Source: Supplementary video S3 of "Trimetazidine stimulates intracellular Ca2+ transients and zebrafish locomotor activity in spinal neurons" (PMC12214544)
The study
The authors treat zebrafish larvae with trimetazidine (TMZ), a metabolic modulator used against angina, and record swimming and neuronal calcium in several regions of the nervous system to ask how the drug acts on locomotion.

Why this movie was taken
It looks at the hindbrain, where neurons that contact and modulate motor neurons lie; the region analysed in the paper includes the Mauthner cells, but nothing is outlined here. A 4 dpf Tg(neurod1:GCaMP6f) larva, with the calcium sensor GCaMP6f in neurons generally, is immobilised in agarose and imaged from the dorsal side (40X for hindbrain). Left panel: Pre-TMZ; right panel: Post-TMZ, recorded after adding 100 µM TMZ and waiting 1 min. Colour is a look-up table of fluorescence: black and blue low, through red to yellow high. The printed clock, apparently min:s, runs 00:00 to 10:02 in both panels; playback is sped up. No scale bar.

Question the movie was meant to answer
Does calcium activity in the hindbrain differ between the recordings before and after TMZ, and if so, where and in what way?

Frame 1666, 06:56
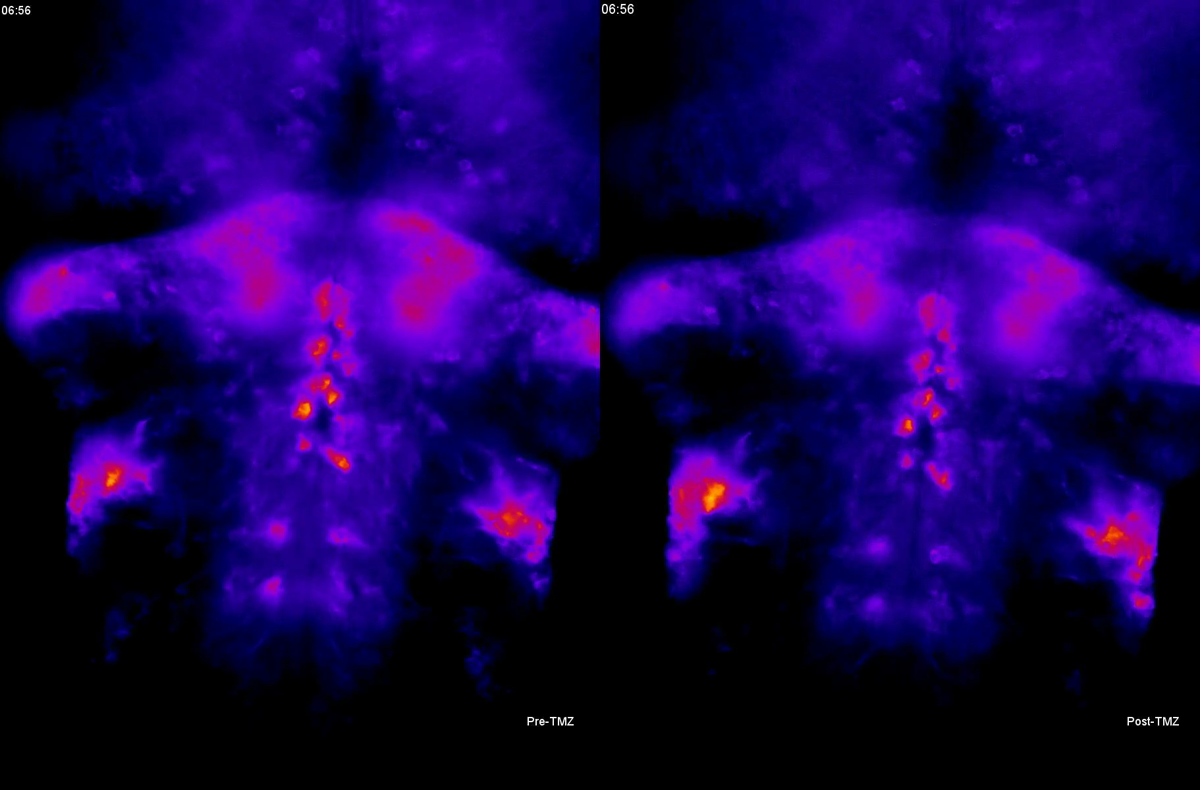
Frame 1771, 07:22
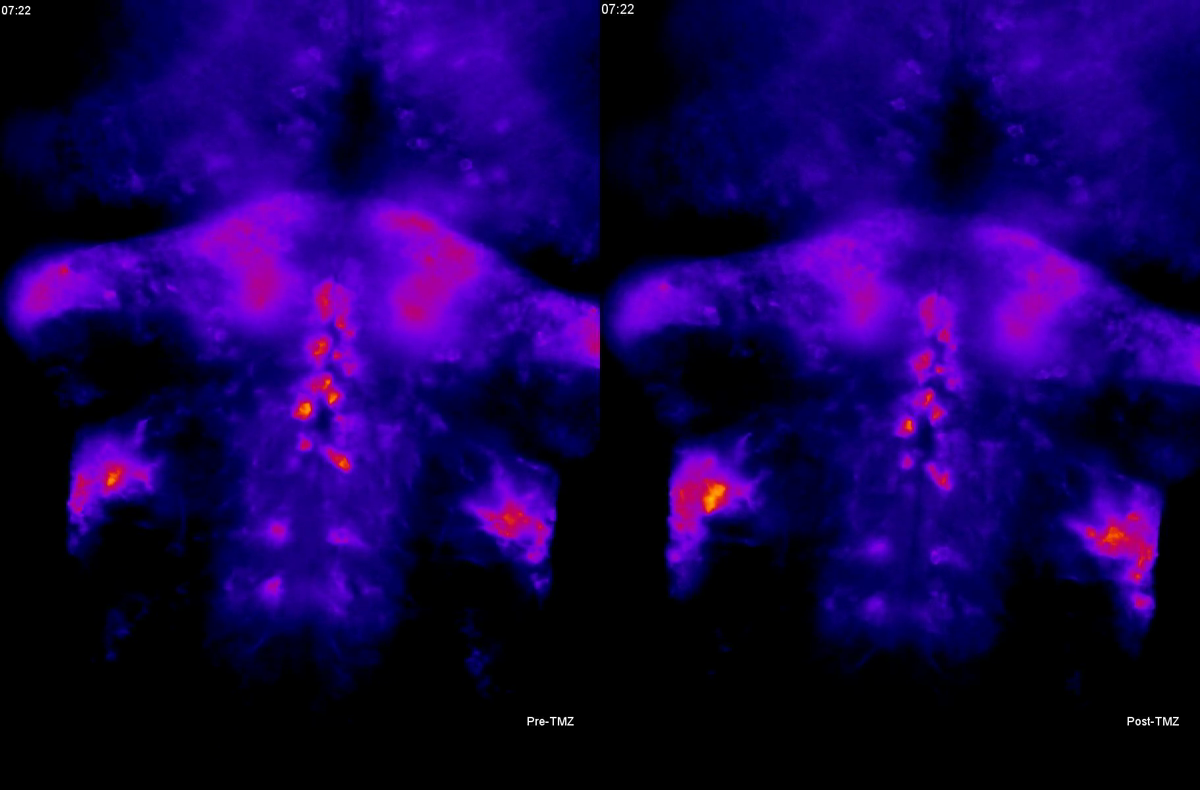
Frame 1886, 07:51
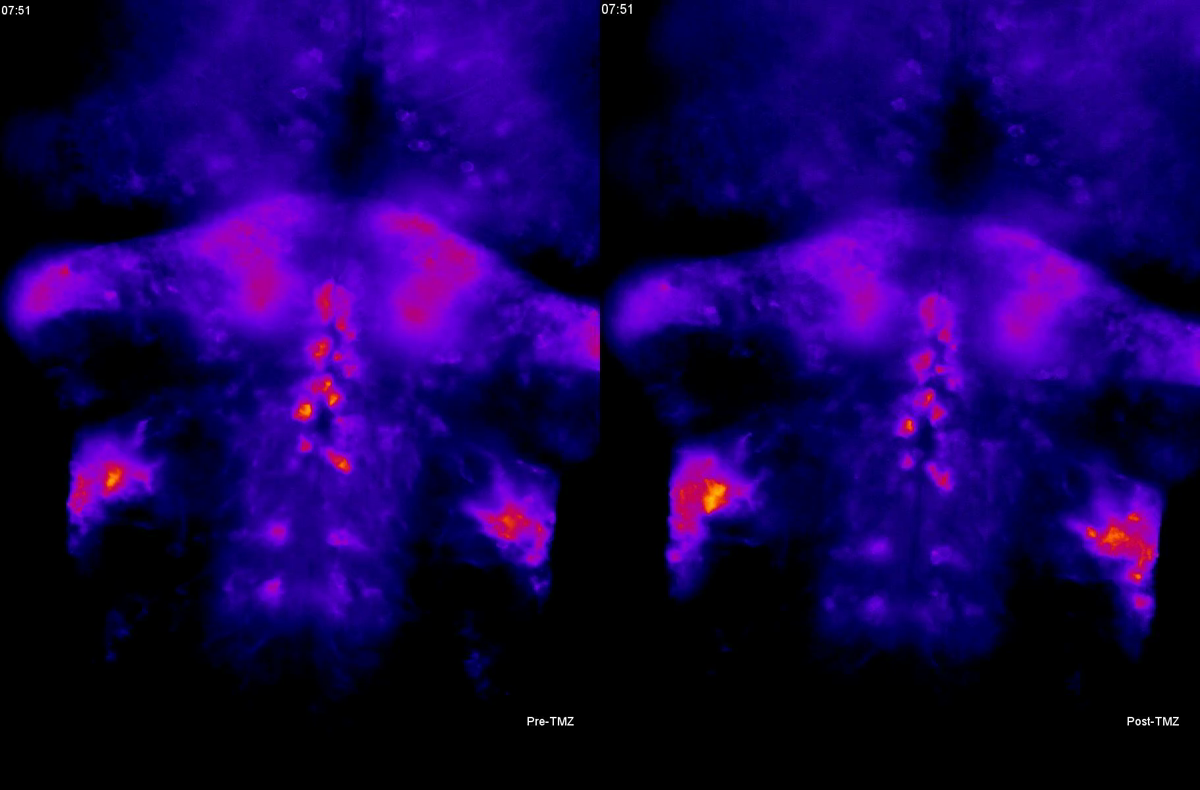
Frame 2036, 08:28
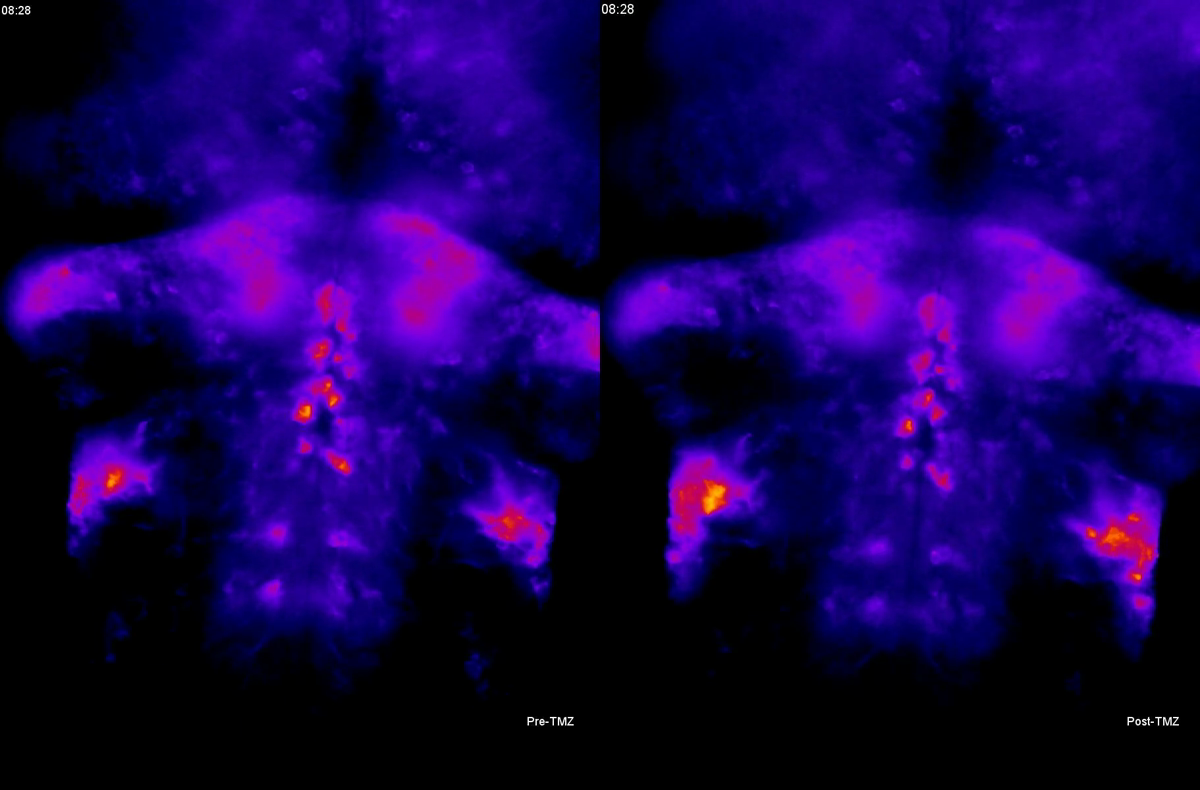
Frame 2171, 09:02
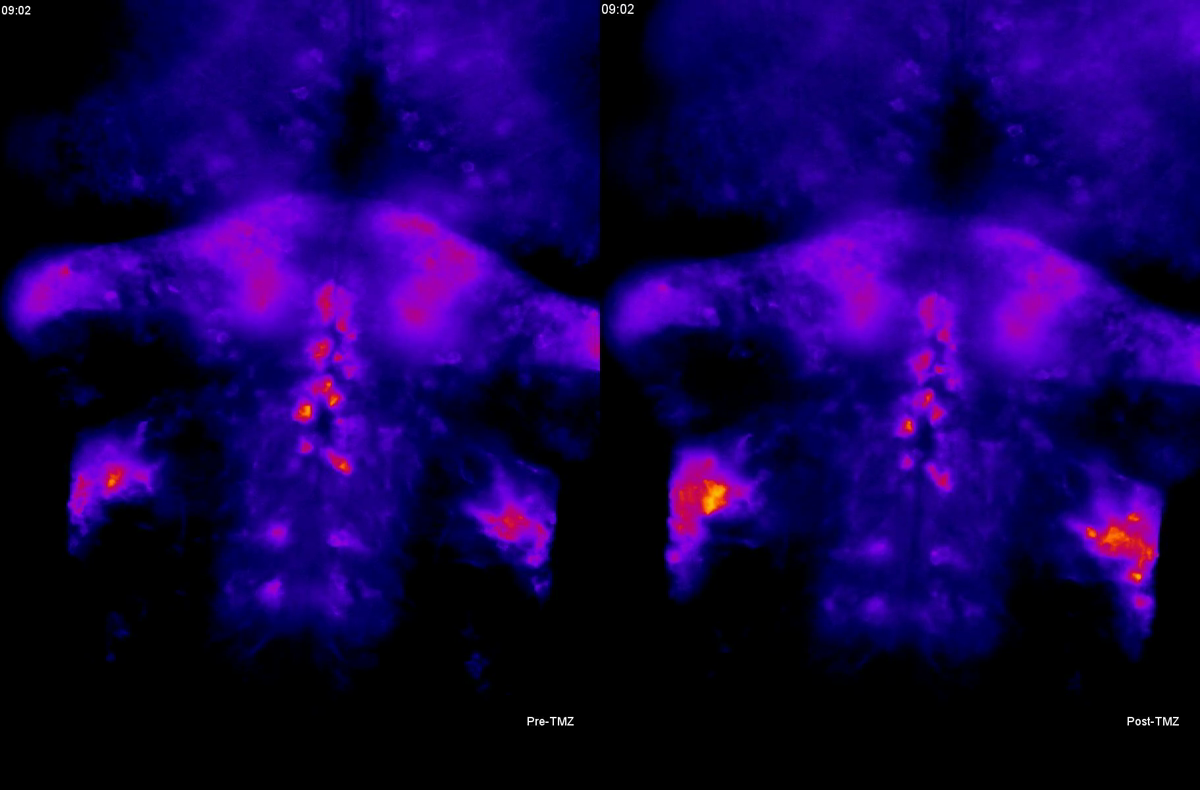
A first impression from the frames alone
Post-drug ganglia brighten in retained steps while cerebellum and hindbrain do not. Seen: pre-TMZ ganglia fade throughout. Post-TMZ ganglia stop fading, then brighten from about 07:20 until they are the brightest structures at 10:02. The notes describe part of the rise as small steps at 06:47, 07:23, 07:36-07:40 and 09:27, several with a twitch or slight shift, and the new level is kept. Cerebellum and caudal hindbrain stay dim, so a global change in gain does not explain it. Inference: resting calcium or tonic firing may ratchet up after each event in sensory neurons, perhaps through slower calcium clearance under altered energy metabolism. Each twitch could equally move more ganglion cells into focus.

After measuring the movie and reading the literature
Late brightening of ganglia, cause unresolved, perhaps movement
In one fish larva, nerve-cell clusters near the ears brighten by about 30% late in the recording made after the drug, but other tissue also regains light, some spots dim while others brighten, and the fish is sliding, so a shift in focus with added haze is somewhat likelier than a true calcium rise.

The decisive tests cannot be run on this file: depth was not recorded, there is no calcium-insensitive marker, and no vehicle-treated larva was available. What follows is one larva.

Neurons carrying a calcium sensor can look brighter because calcium rises, because they move into focus, or because stray light grows. The first reader saw the lateral clusters, tentatively cranial sensory ganglia, brighten late after trimetazidine and suspected a calcium ratchet driven by twitches.

The brightening is real in 2 of 2 ganglia. After registration both fall for 6.6 minutes, then rise about 30%, back to that recording's starting level; before the drug neither rises. Both end higher across 10 of 11 late twitch windows, but so does caudal hindbrain in 7 of 11.

Two parts of the description fail. Other tissue does not simply stay dim: from 7.5 to 10 minutes caudal hindbrain regains 20% and right tectum 29%, as diffuse light without added fine detail. Ganglia gain detail too, so something local happens there. Nor is it a clean staircase: three right-ganglion cells ramp between twitches to at least twice their local contrast, while a neighbour dims. Among unselected left-ganglion spots, 7 of 19 gain and 6 of 19 lose.

Cells trading brightness while the larva slides 9-10 pixels, fastest at the onset, suits a tilt or depth shift. Before the drug, 4 of 15 left spots also gained contrast over the full recording. I put repositioning plus haze at about 50%, as inference.

Several measurements oppose it. In the matched late window before the drug, with similar sliding, 0 of 31 spots gained. Three of 11 twitch windows with almost no shift still gained 2-3%, and one cell kept rising while lateral position was nearly flat. A sustained calcium rise from any cause therefore stays at about 40%; a drug-driven ratchet from slow clearance at about 5%.

The size of the effect does not repeat. In the whole-brain movie 2 of 4 tracked spots, both caudal, end 4-5% up after the drug, but 5-7% up before it, so slight gain there is not drug-specific. The spinal movie has no such ganglia.

The paper's Fig. 4 measures a hindbrain region and finds more frequent events; no figure or supplement opened shows this rise. The nearest other paper opened describes subset-selective calcium rises in isolated vagal neurons under mitochondrial poisons, which gives loose plausibility only. This is a weak lead and mainly a caution about focus drift.

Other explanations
Sustained calcium rise in a subset of ganglion cells from any cause (drug, light, agarose time, decline): about 40%. FOR: contrast gain in 5 of 8 chosen spots, on both sides and between twitches; 0 of 31 gains in the matched pre-drug window. AGAINST: 6 of 19 left spots lose contrast, diffuse gain elsewhere, and caudal spots in the whole-brain movie gain slightly with or without drug. Drug cause is untested.
Per-event ratchet by slow clearance under TMZ (the first reader's inference): about 5%, inside the 40%. FOR: 10 of 11 windows end higher. AGAINST: ramps between events; caudal hindbrain transients mostly decay (07:36 +15.4% peak, +0.7% residual; 08:27 +20.7, +1.6), though 7 of 11 residuals are positive, so retention is not ganglion-specific. Clearance was not measured.
Lamp, gain or display change alone: under 5%. Neighbouring spots go opposite ways; background clipped at zero prevents a direct offset test.
Other or mixed: the remainder.

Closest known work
PMC12214544 (source, opened): same drug, line and movie; reports hindbrain event frequency, not ganglion baseline.
PMC5937758 (nearest other paper, opened in selected passages): mitochondrial inhibitors raise cytosolic calcium in a subset of dissociated vagal sensory neurons. Same: metabolic perturbation, subset-selective sensory calcium rise. Differs: isolated neurons, mitochondrial poisons rather than TMZ, no motion issue.
PMC5912907 (search abstract only): imiquimod evokes TRPA1-dependent zebrafish somatosensory responses; not TMZ.
Left as new, if calcium were proven: a late, sustained rise in some zebrafish cranial ganglion cells. No TMZ and sensory-ganglion calcium paper appeared in the searches.

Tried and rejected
Uniform gain: rejected by opposite-going neighbours. Lateral drift out of a fixed window: rejected, the rise survives local registration. Pure haze: rejected for ganglia, whose detail gains 10-14%. Step map against twitch map: weak correlations (0.36 left, 0.17 right, versus 0.73/0.60 with baseline brightness), but the twitch map is motion-contaminated, so not decisive. A 60% pre-drug rise in a whole-brain spot came from an unregistered window; registered, it is a flare that decays to a 5% residual. Not done: shuffled-event null, depth test, step size versus displacement regression. The right-ganglion post-TMZ spot count and between-event slopes were cut off in a check and are not used.

